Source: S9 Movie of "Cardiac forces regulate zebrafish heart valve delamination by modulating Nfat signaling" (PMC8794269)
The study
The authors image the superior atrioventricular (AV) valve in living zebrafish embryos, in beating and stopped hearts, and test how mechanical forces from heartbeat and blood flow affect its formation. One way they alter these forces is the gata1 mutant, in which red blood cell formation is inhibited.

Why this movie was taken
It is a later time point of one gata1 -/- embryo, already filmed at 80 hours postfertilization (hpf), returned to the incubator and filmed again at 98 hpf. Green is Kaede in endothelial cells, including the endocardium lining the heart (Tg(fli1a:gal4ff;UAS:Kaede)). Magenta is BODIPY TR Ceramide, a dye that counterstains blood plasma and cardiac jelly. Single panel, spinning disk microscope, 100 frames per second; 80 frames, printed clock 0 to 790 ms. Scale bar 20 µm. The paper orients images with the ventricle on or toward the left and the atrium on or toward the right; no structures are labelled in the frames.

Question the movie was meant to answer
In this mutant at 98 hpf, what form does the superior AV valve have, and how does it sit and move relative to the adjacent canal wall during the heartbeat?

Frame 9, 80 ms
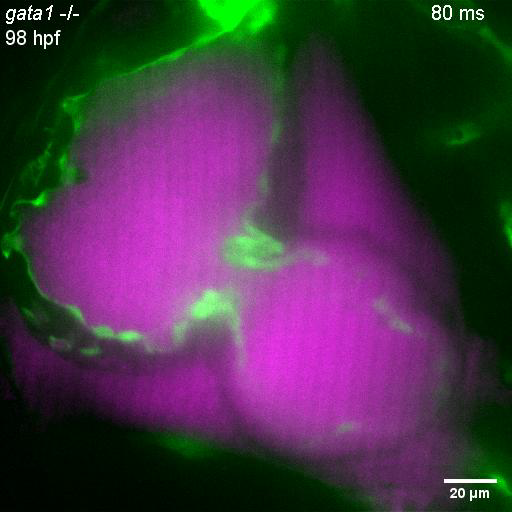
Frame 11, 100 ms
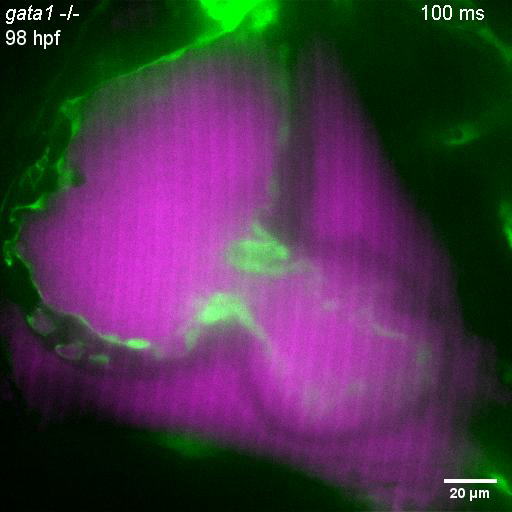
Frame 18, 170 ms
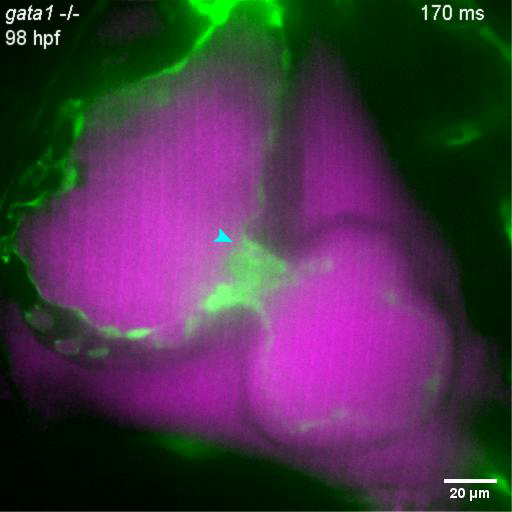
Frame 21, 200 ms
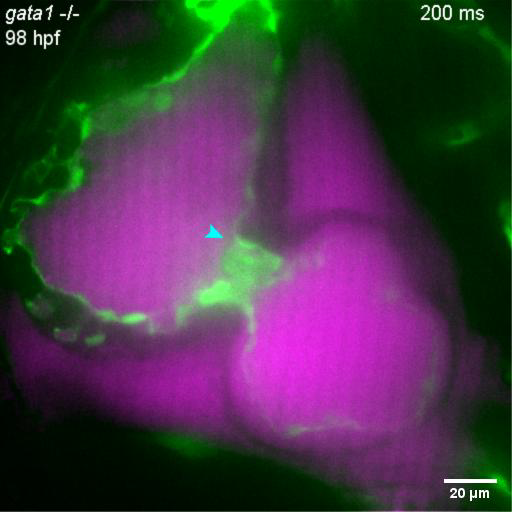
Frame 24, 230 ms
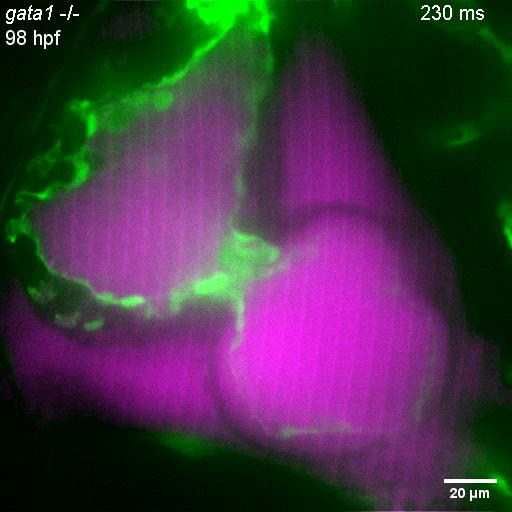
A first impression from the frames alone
The split between valve layers shows only while the heart is loaded and disappears at rest. Seen: the notch opens during atrial contraction (about 80-140 ms) and is pressed nearly shut near 150 ms. It returns as a slit at 170-260 ms, and the layers lie flush from about 290 to 430 ms. The second beat repeats the sequence. Inference: the layers may already be unbonded at this corner yet touch at rest, so the valve has a hidden, load-dependent compliance. A stopped or diastolic heart could then be scored as having no delamination although a split exists. Alternative: a phase-locked shift of tissue through the optical plane.

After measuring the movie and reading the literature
Heart-valve split gapes and closes every beat
In one zebrafish embryo lacking red blood cells, a small notch between heart valve and wall opens and shuts in both filmed beats and is hidden while the heart fills, much as the authors already showed in normal fish by comparing beating and stopped hearts.

No test that would prove a hidden split in this fish can be run from the movie: it is one plane of one embryo, without a stopped-heart image, a tracer or a junction stain. What follows is what the pixels do show.

The superior valve is a thick mass hanging from the canal wall. As the atrium contracts, the wall strand stands off the mass and leaves a wedge open to the ventricle. The wedge shuts near 150 ms as superior and inferior leaflets meet. A dark line then appears beneath the wall strand until about 260 ms, and during filling no line separates strand and mass. Both phases return in the second beat, 37 frames later. The first reader's sequence is right in 2 of 2 beats.

Two measurements weaken it. The wedge is only a 12-15% dip, while empty lumen reaches 13% at the 95th centile, so it is believed for shape and repetition. The later line reaches 20-23% but deepens toward the tissue interior, with BODIPY close to tissue and far below ventricular plasma. It may be a dim pocket between cells, a similar one of which is visible at rest. Calling both phases one gap that returns is not established.

The comparison movies make the finding ordinary. Layers part with the beat in 3 of 4. The fourth, the same mutant before delamination, has the strand joined at the ventricular edge and no comparable wedge by eye. The control also has a ventricular-side notch in 3 of 3 atrial contractions, absent in filling frames 25 and 28. This counts against anything special to the mutant.

That a split can hide when layers touch is the paper's own opening argument. Beating and stopped images of the same embryos show the delaminated inner layer folding back onto the canal wall. Legends say layers separate during each heartbeat, and figures use the least compressed phase. This fish is pictured with the arrowed gap in S12A.

The best reading is a delayed, narrow delamination parted and closed by canal movement. Tissue passing through the plane surely contributes and is not excluded. Cause and compliance are untested. The nearest paper is the source itself; all that is left is the order of events in one 98 hpf mutant, and half of that order may be a pocket. Interest is low.

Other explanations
1. Phase-locked motion through the optical plane makes or hides the notch (about 15% as sole cause; very likely contributes). For: one z-slice; the valve moves about 25 px vertically and 30 px laterally per beat and tissue brightness changes with phase. Against: not seen in S8 filmed the same way; authors report gaps from z-stacks in other fish. Not excluded.
2. The 170-260 ms slit is a dim internal pocket or cell boundary, not the delamination gap (about 50%, that phase only). For: reversed green gradient and near-tissue red; a similar pocket persists at rest. Against: the authors' arrow in S12A marks the gap at this phase, though at the ventricular corner where the slit is shallowest.
3. Bonded tissue bending at a re-entrant corner (about 10%). For: no junction marker here. Against: the authors score this fish as delaminated.
4. Display or compression artefact (under 3%): returns in beat 2 and occurs in frames without the arrow.

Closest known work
PMC8794269 (opened), the source, is nearest: same phenomenon and same movie. It lacks a phase-by-phase description of a gata1 mutant at 98 hpf, and its stopped-heart folding is stated up to 80 hpf; only that timing detail is left. PMC4894956 (opened at passages): fast imaging of a beating 72 hpf valve confirms inner cell layers; no load-dependent gap in those passages. PMC13025464 (opened at passages): review citing delamination errors and thick valves in gata1 mutants; no hidden gap in those passages. Scherz et al. 2008, high-speed valve imaging, appears only as a reference in PMC4894956; not opened and not used as evidence.

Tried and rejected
My own first idea, that the atrial-contraction notch is peculiar to the mutant, was tested in the control S7 and rejected. Black top-hat slit map responded to internal pockets and arrow edges; replaced by column dips with a lumen noise reference. Largest dip per frame mixed notch and pocket, so the dip was restricted to a band under the wall strand. The tracker slides over the deforming mass, so offsets are approximate. Dips in S7 at x=268-283 and in the first S7/S8 maps fall partly on cardiac jelly, the inferior leaflet or chamber walls; not used. In S8 green background near zero makes fractional dips meaningless, so absence there rests on the images. Splicing and saturation rejected as causes.

